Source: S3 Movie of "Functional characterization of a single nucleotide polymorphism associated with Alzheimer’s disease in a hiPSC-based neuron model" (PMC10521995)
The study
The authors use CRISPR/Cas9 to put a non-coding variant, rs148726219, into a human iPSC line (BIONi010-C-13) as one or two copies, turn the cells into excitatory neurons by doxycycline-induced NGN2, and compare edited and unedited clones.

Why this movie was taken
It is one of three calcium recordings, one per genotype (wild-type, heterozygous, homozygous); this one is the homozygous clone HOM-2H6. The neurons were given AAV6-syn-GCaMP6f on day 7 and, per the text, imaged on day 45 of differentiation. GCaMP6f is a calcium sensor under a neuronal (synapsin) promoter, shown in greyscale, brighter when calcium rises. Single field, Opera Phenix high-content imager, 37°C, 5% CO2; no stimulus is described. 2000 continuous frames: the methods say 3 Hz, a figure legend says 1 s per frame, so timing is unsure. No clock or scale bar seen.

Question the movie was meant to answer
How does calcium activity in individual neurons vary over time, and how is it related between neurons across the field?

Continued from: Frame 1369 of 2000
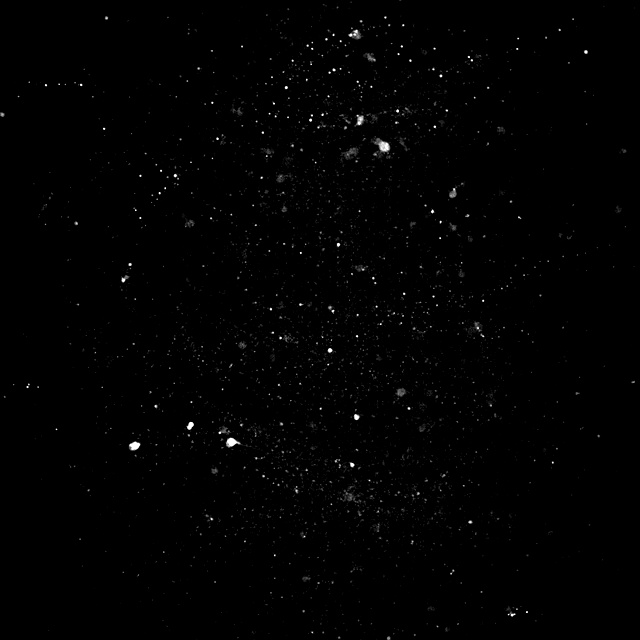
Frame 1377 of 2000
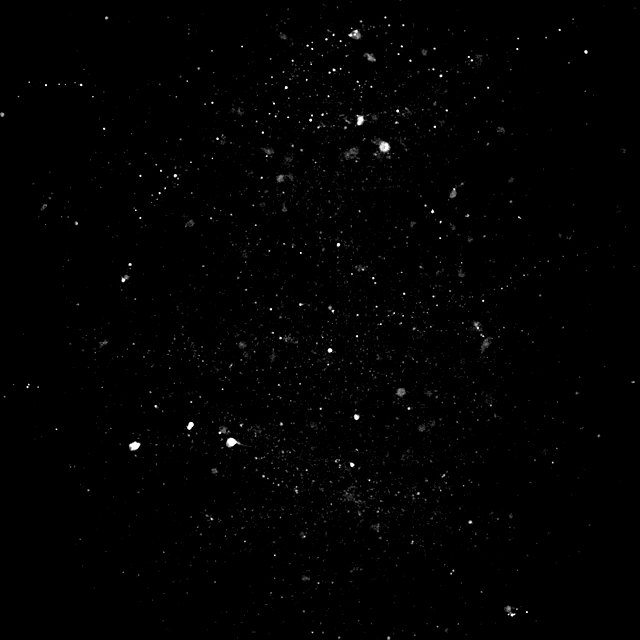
The network has fired a brief shared burst and largely cleared its calcium within eight file frames. Somata from the dense centre to both edges were near rest at frame 1369, bright by 1372 and mostly dim again by 1376. Such abrupt, field-wide recruitment fits recurrent, probably glutamatergic, excitation, and extrusion and uptake then act almost as fast.

Clearance is uneven. The lower soma of the pair left of the upper-centre group, the elongated cell right of the dense centre and the lower-right cluster flare together and keep a weak glow at 1377, perhaps from larger calcium loads or a few late spikes. A soma with a short process right of the centre hardly responds. The bright upper-centre body rises again, confirming that it follows the network.

About 85 percent of the responsive somata take part. This short, nearly synchronous form, one bright image between two quiet ones, is the usual one here, so the network spends most of its time at rest and its bursts are brief events.

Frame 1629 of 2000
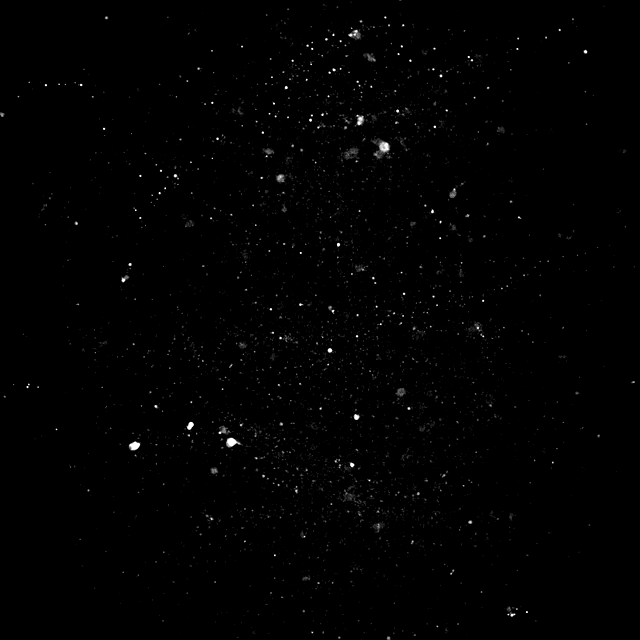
The network has burst at least eleven times over this stretch and is back at rest. Shared responses come at about frames 1381, 1397, 1421, 1465, 1489, 1505, 1521, 1545, 1565, 1585 to 1593 and 1617, with the longest pause about 44 frames. Recruitment ranges widely, from about 40 percent of the responsive somata at 1421 to 85 percent at 1465 and 1617. The same cells returning after more than a thousand frames argues that connectivity, probably glutamatergic, is stable. Yet the average burst signal is now some 40 percent smaller than in the first 250 frames, while the steady puncta have faded by only about 14 percent. Bleaching therefore probably explains part of the loss, and weaker or less complete firing the rest.

Some cells lead. The lower soma of the pair left of the upper-centre group lights at 1461 and again at 1485, one image before the bursts at 1465 and 1489. Emphasis also shifts between members: the elongated cell is weak at 1585 but lights one image later.

The bright upper-centre body rises with each burst, so it is a network member. The compact upper-left body switches on after 1381, 1453 and 1505, and again as the burst at 1585 begins, holding for 16 to 32 frames each time.

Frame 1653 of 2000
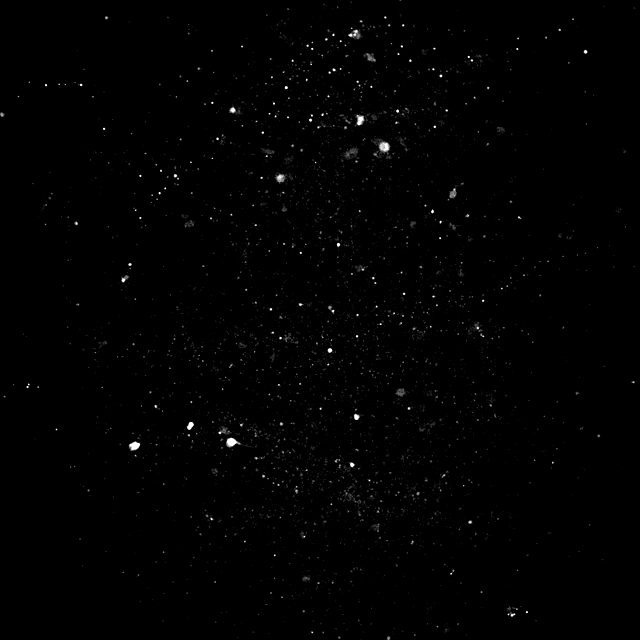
The network fired one brief shared burst and returned to rest. Somata from the dense centre to the edges were quiet through frame 1637, bright at 1641 and mostly near baseline by 1645, with about 87 percent of the responsive cells joining. Such tightly shared timing still fits recurrent, probably glutamatergic, drive, and most cells apparently carried a small calcium load that extrusion and uptake cleared quickly.

The lower soma of the pair left of the upper-centre group is bright at 1629, fades by 1633, joins the burst at 1641 with a thin process glowing below it, dims, then fires alone at 1653. It is probably more excitable than its neighbours, yet cannot ignite the network by itself. The soma just below the topmost bright cell also lights early, by 1637.

The compact upper-left body switches on at 1633, before the burst this time, and stays steady through and after it, while the diffuse soma beside it rises and falls. Most earlier onsets came at or just after a burst, so this one shows that it can also switch on without an obvious trigger. A self-sustaining calcium plateau fits this better than a normal spike-driven transient, but the cause is not shown.

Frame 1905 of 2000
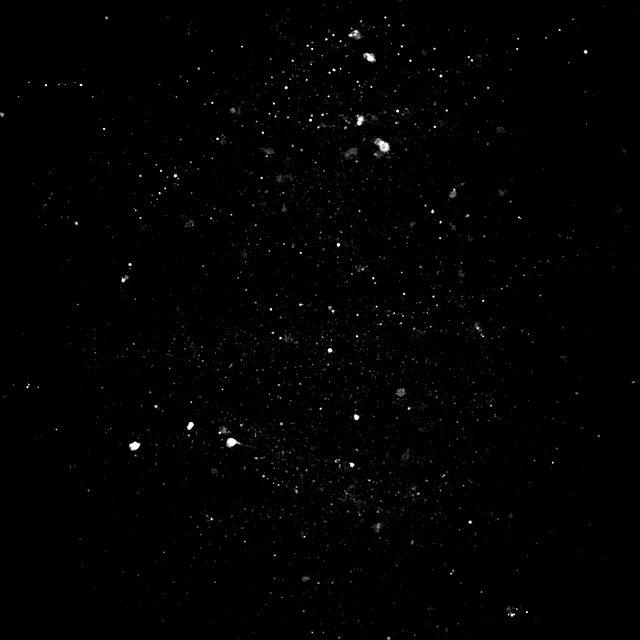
The network has gone on bursting throughout this stretch. Shared responses come at about frames 1665, 1721, 1733, 1765, 1805, 1845 and 1893, with smaller ones near 1689, 1705, 1781 and 1881. The two strongest, at 1721 and 1733, recruit about 80 percent of the responsive somata, but most of the others reach only 60 to 70 percent and the small ones about a third. Full bursts are therefore rarer and separated by partial ones, which could mean weaker recurrent excitation; fading of the sensor signal also lowers the count. The weak glow at 1821, including both cells of the pair left of the upper-centre group, follows a small event at 1817.

Private activity continues. At 1905 the soma touching the near-saturated upper-centre cell is lit while the network is silent. A soma just below the topmost bright cell holds a high signal from about 1769 to 1789 and again from 1885 to 1909, outlasting the bursts, so this responsive cell can also sustain calcium. The lower-right cluster's glow at 1737 is the tail of the burst at 1733.

The compact upper-left body shows further plateaus starting near 1709, 1769, 1829 and 1885, three of them just after partial or full bursts.

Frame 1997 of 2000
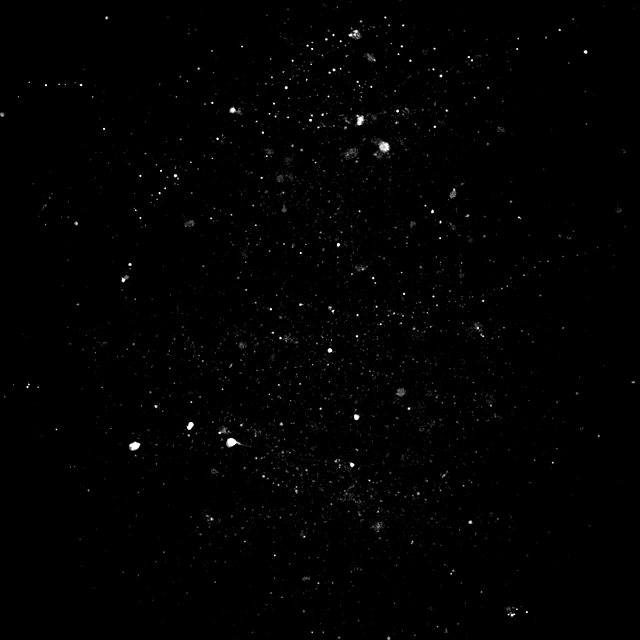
The network ends the recording in a dense run of shared bursts, at about frames 1913, 1925, 1937, 1953, 1965, 1977 and 1989, mostly 12 to 16 frames apart, and is at rest at 1997. Participation swings between about 56 and 84 percent of the responsive somata, with the largest response at 1977. Most cells fall to near rest between them, so this is repeated ignition, probably through recurrent glutamatergic synapses, and not one prolonged response.

The soma just above the elongated cell, right of the dense centre, brightens from 1917 to 1933, and at 1920 it is lit with the network quiet, so it sustains its own calcium between bursts. The lower-right cluster peaks one image late at 1981, after most cells have recovered. The compact upper-left body switches on just after 1937 and again at 1989, as in most earlier plateaus.

Overall, these homozygous neurons keep bursting together at an undiminished rate to the end. The average burst signal, however, has roughly halved since the start and fewer cells clear the threshold, more than the fading of steady puncta explains. Whether the variant shapes any of this needs the other genotypes and replicates.

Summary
These human NGN2 neurons, homozygous for rs148726219, form a spontaneously active network. When cells fire, voltage-gated channels presumably admit calcium, GCaMP6f brightens, and extrusion and uptake restore rest. From frame 13 to 1989 the network fired about 87 shared bursts, a median of 20 file frames apart (8 to 56, irregular). Somata from the dense centre to both edges usually light in the same image and mostly clear in one or two distinct images, so the network is at rest most of the time. Dense runs 12 frames apart (653 to 689, 1913 to 1937) and pauses of 40 to 56 frames (569 to 621, 689 to 733) both occur. The mechanism was not tested; in other NGN2 cultures, grown with astrocytes, blocking AMPA receptors abolished network bursts (PMC11067005), so recurrent glutamatergic excitation is likely. Burst size did not depend on the preceding interval, giving little support for depression or afterhyperpolarisation as a simple pacemaker. The burst rate held to the end, but the average burst signal roughly halved and participation fell from about 88 to 65 percent, while steady puncta faded by only about 17 percent; bleaching is probably part of the cause. Several saturated bodies barely changed and may be overloaded cells or debris.

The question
The movie answers much of this. Activity in individual neurons varies as brief, repeated calcium rises of unequal strength. Most responsive neurons are strongly related across the field: 116 somata that follow the network correlate with one another at a median of about 0.7, and a typical one joins almost nine in ten bursts. The relationship is incomplete: the soma touching the near-saturated upper-centre cell barely correlates with the network (353, 437, 1905), the lower-right cluster often lags by one image or clears slowly and only occasionally fires alone (261), and some cells skip bursts. Order within a burst is mostly faster than the sampling, and rates in seconds are unknown because the timing is uncertain. The paper's wild-type and heterozygous recordings also burst across the field and also weaken, but one field per genotype cannot reveal the variant's effect.

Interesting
First, some neurons fire alone yet join network bursts, notably the lower soma of the pair left of the upper-centre group (496 then 509; 1653). It sometimes lights one image before a burst (973, 1461, 1485). Higher intrinsic excitability could explain this. I am confident of the solo events, but not of leadership. Glutamate-receptor blockers would show whether solo firing persists; stimulating single cells would test ignition.

Second, successive bursts change membership: the elongated cell and centre-left soma lit at 1081 but hardly at 1093, with rest between, while others strengthened. Refractory cells, failing inputs or overlapping subnetworks could do this. I am confident of the change, not of its cause; trace clustering at verified, faster frame rates, with voltage imaging, would test it.

Third, the compact upper-left body switches in place between dark and a steady bright state, holding each plateau for roughly 16 to 72 frames. In 23 of 27 cases it switched on in or just after a network burst, about twice the chance rate, whereas it switched off at no preferred time. A synaptically triggered, self-sustaining calcium plateau, as in bistable neurons elsewhere (PMC12644004), is possible, though the object could be a damaged cell or bleb. I am confident of the coupling, but not of its identity. A calcium-insensitive reporter, calcium-channel blockers and focal stacks would help.

